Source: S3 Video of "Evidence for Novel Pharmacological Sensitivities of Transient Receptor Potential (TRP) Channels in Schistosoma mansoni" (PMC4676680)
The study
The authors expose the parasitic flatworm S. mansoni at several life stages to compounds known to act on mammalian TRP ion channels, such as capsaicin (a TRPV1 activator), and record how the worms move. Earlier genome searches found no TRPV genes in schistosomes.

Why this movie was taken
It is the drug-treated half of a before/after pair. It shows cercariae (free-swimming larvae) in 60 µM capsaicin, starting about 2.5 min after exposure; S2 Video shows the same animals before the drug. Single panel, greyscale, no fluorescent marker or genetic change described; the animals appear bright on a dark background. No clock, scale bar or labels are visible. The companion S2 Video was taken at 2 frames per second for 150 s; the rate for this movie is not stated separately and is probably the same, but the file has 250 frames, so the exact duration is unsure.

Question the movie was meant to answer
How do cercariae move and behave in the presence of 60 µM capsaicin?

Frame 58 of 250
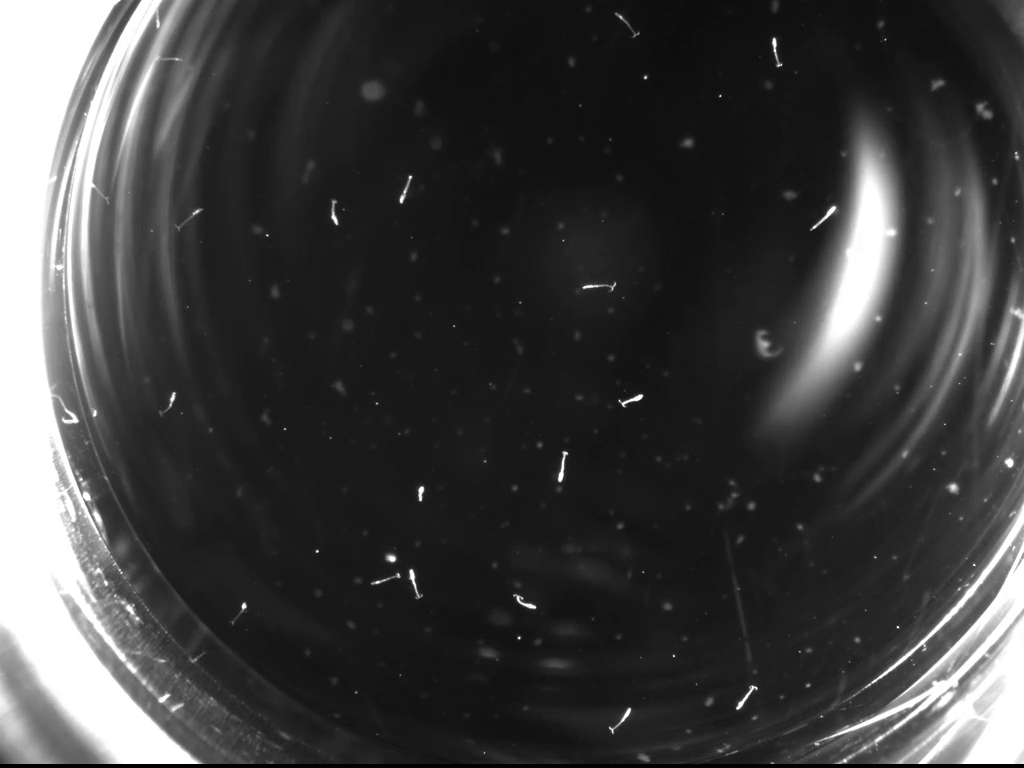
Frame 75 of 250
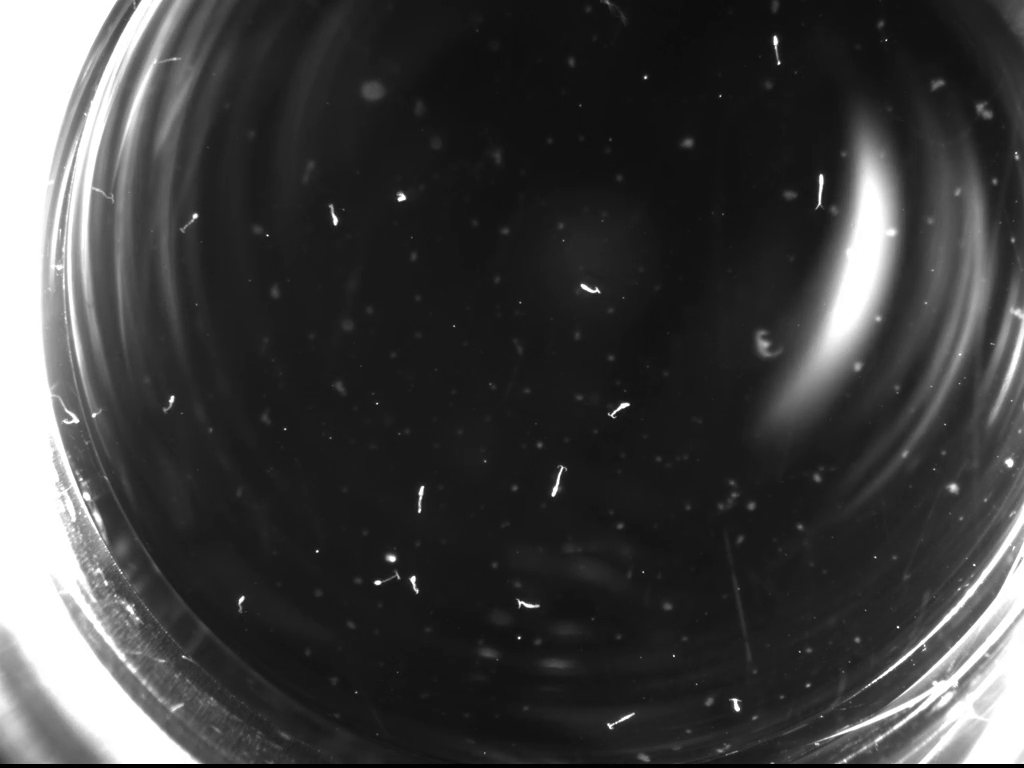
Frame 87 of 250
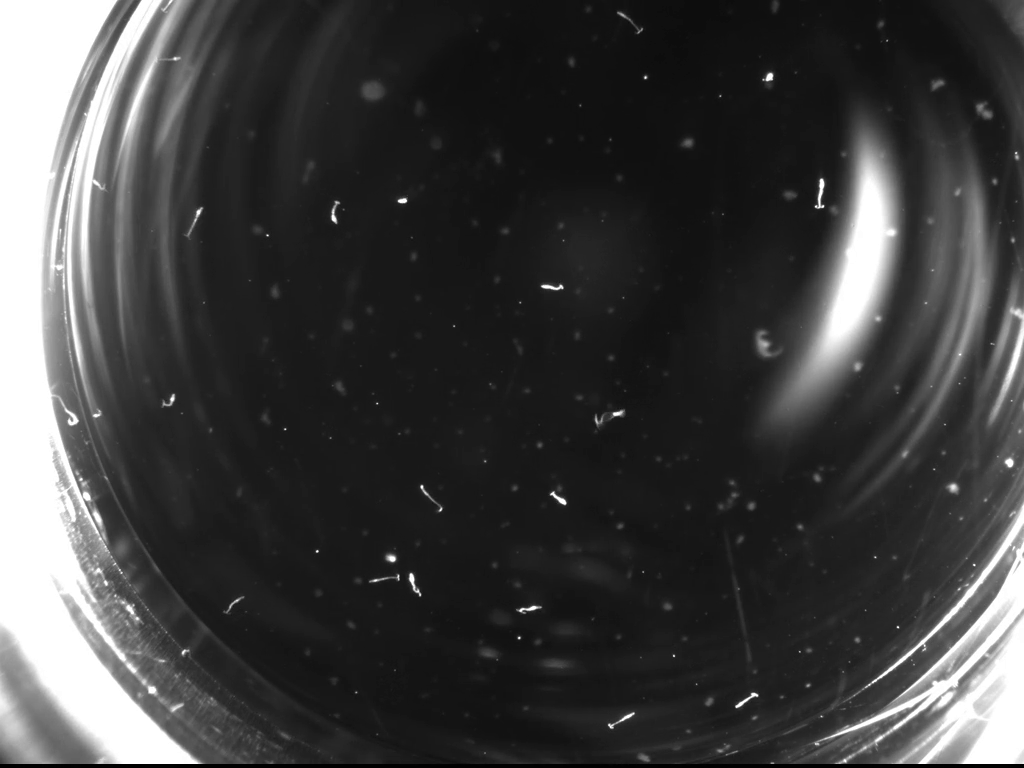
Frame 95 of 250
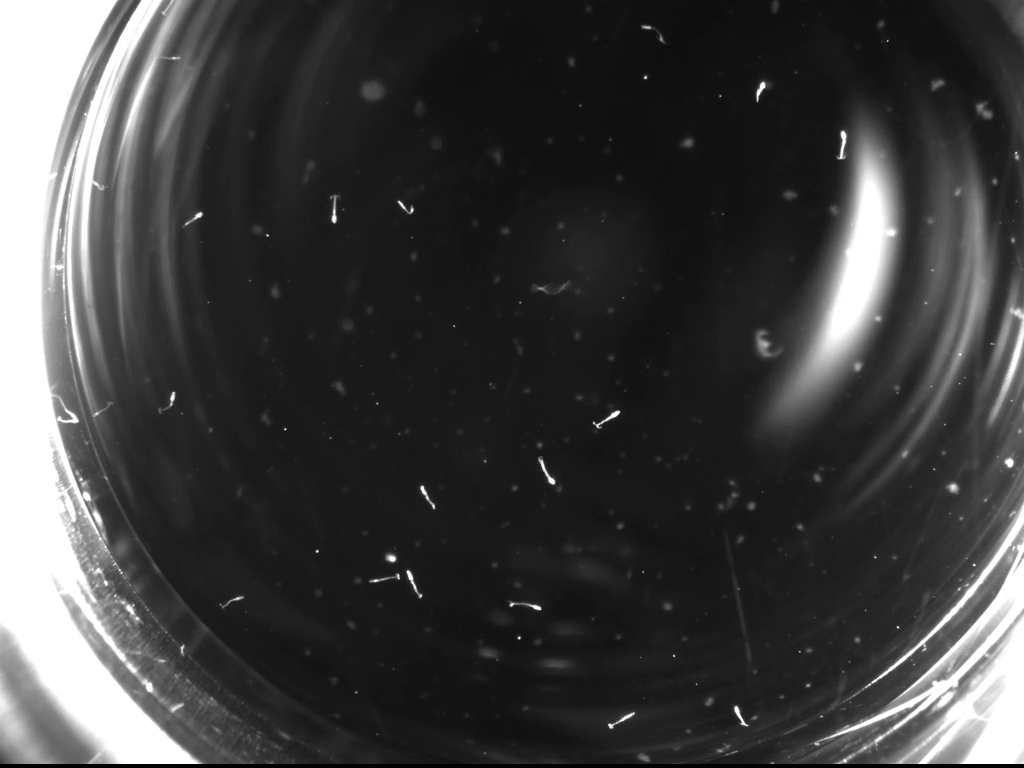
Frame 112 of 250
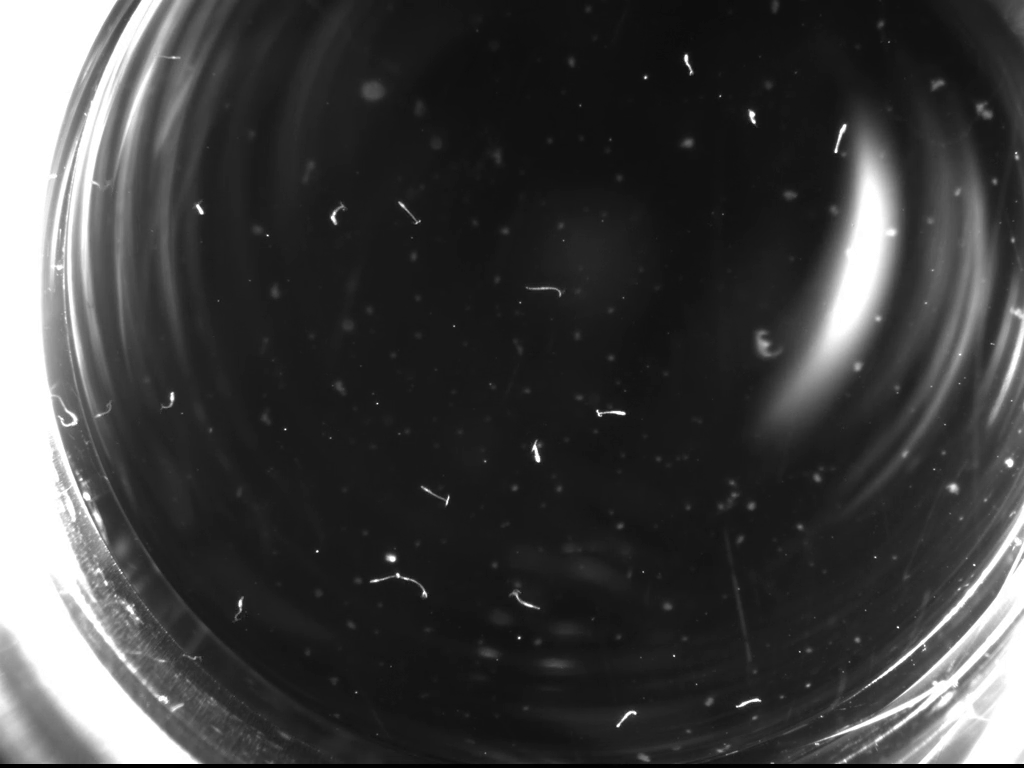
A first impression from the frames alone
Tail beats make node-and-loop outlines resembling a standing wave, with little travel. Seen: in each of these frames a beating cercaria blurs into a chain of crossing loops spanning head and tail, and it rests close to the same place afterwards. Established: an undulating swimmer gains thrust from bends that travel along the body; bends that rise and fall in place give little. Inference: capsaicin may spare left-right alternation but disturb the head-to-tail delay between bends. That would explain vigorous beating without travel better than short bouts alone. The exposure spans an unknown number of strokes, and normal recoil also creates nodes, so the outline alone does not prove a standing wave.

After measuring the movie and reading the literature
Loop-shaped tail blur also appears in normal swimmers
The loop-and-node blur of beating schistosome larvae in capsaicin is not a sign of a broken stroke, because swimming larvae show it before the drug too; what differs in the drug movie is that beating is brief, moves the larva less, and goes head-first more often than tail-first in the seven larval tracks that could be measured.

Two tests this question needs could not be run: stroke phase, which requires high-speed video, and a vehicle control, which the movies do not include. What follows is what these pixels show, in one drug movie and its before-drug partner.

S. mansoni cercariae normally swim tail-first with fast tail beats. The first reader saw beating larvae in capsaicin blur into crossing loops and asked whether the drug had turned a travelling wave into a standing one.

The loops are real in 8 of 8 named frames. That the larva stays put holds for about half: near frames 95, 207, 228 and 235 it moves 10 px or less, but around 36, 121, 150 and 211 it moves 16 px or more.

The deciding test is the before-drug movie. There the same nodes and loops are the usual look of a swimming larva, with a median 39 px of travel per frame. The 52 loop frames I labelled in drug give 6 px. So the outline does not tell a productive beat from an unproductive one. Drug outlines are somewhat slimmer (width/length 0.27 against 0.34, overlapping). A standing wave in single bouts is not excluded, but nothing here supports it.

What does differ is timing and direction. Drug loops last one or two frames (34 and 9 of 43 runs). Counting each step once, 21 of 28 drug steps are head-first, from 7 tracks: five mostly head-first, two ties, none mostly tail-first. Before the drug, 549 of 552 steps are tail-first. The head end read from a blurred frame agrees with the neighbouring sharp frame in 35 of 36 checks, and the trailing fork is visible in frames 84-85, 120-121 and 150-151. Against this, a cruder endpoint method gave a weaker bias, 14 head-ward to 8 tail-ward above 5 px, and one mid-dish larva first travelled tail-first.

The source paper says capsaicin abolishes cercarial swimming and larvae stay largely in place. Figs 1 and 2 show other stages; no legend read covers cercariae beyond the videos. The nearest paper, PMC2632657, lists body-first and intermittent swimming as normal S. mansoni behaviours that rise in mixed-species conditions. What is left as new is the counted head-first bias in a capsaicin movie.

Verdict: outline confirmed, standing-wave reading not supported. The remainder is a lead: brief, often head-first bouts, with cause and mechanism untested.

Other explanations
1) True standing wave / lost head-to-tail delay. For: some drug loops give almost no move (f108, f162, f206-207: 0-6 px). Against: same outline in fast S2 swimmers; some drug loops travel 20-38 px; a blur envelope holds no phase. About 0.07 generally; not excluded for single bouts.
2) Bouts shorter than the frame interval. For: 34 of 43 drug runs last one frame. Against: two-frame pairs still fall short of 39 px (84-85: 16 px; 150-151: about 22 px). Contributor, about 0.6.
3) Smaller amplitude or more stretched body. For: 0.27 against 0.34. Against: overlap, view angle, labels by eye. About 0.4 as contributor.
4) Larvae stuck to the dish. For: many stay in place. Against: several travel. Untested; about 0.25 as contributor.
5) Head-first count is a polarity, linking or shape-change error. Against: 35 of 36 polarity agreement; bias stays at 15 px or more (11 of 16) and 20 px or more (9 of 12). For: one pair (f35-37) is partly merged with another object, and centroids shift when a larva stretches. About 0.1.
6) Time in the dish, crowding or handling, not capsaicin, causes the switch. For: no vehicle control; body-first swimming also rises in mixed-species conditions (PMC2632657). About 0.3.

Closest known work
Nearest: PMC2632657 (opened). S. mansoni swimming categories: straight-line, zig-zag and circular are tail-first; body-first swimming, drifting with intermittent motion and spinning without progression are listed as normal repertoire; body-first time rose in mixed-species conditions. Same: body-first and intermittent swimming exist and increase under a condition. Left as new: the shift in a capsaicin movie, by count, and that the blur outline is the same in both directions.
PMC4676680 (opened): same movie; loss of travel only.
PMC6797223 (opened): a rotifer factor paralyses S. mansoni cercariae, leaving writhing or short-distance swimming. Differs: compound, paralysis, no direction.
PMC4890892 (opened): continuous and intermittent swimming are normal in other cercariae. Differs: marine species, electrophysiology.
PMC10526200 (opened): recoil lets a purely oscillating body deformation still propel. Differs: fish model.

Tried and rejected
Euler-number hole detector: in drug it mostly picked tail forks. Brightness-fraction blur classifier: selected faint sharp larvae. Double-ridge score: good in S2, in drug also picks bent sharp larvae, so a frame-change test and hand labels were added. Whole-frame difference: not used, since larva numbers and framing differ. First direction count (24 of 32 drug, 743 of 780 S2 tail-first) counted steps twice and used untracked links; replaced by a check.
Results against my reading: the sharp-frame endpoint method gave only 14 head-ward against 8 tail-ward above 5 px, and 11 against 3 above 10 px, with duplicate bouts; 7 of 28 drug steps are tail-first, 4 of them from one mid-dish larva (f8-11, f36); 2 of 7 tracks are ties; and shape differs somewhat between movies, so the outlines are alike but not identical. The jump detector was dominated by two neighbours swapping links near (400-415, 580); those were excluded.

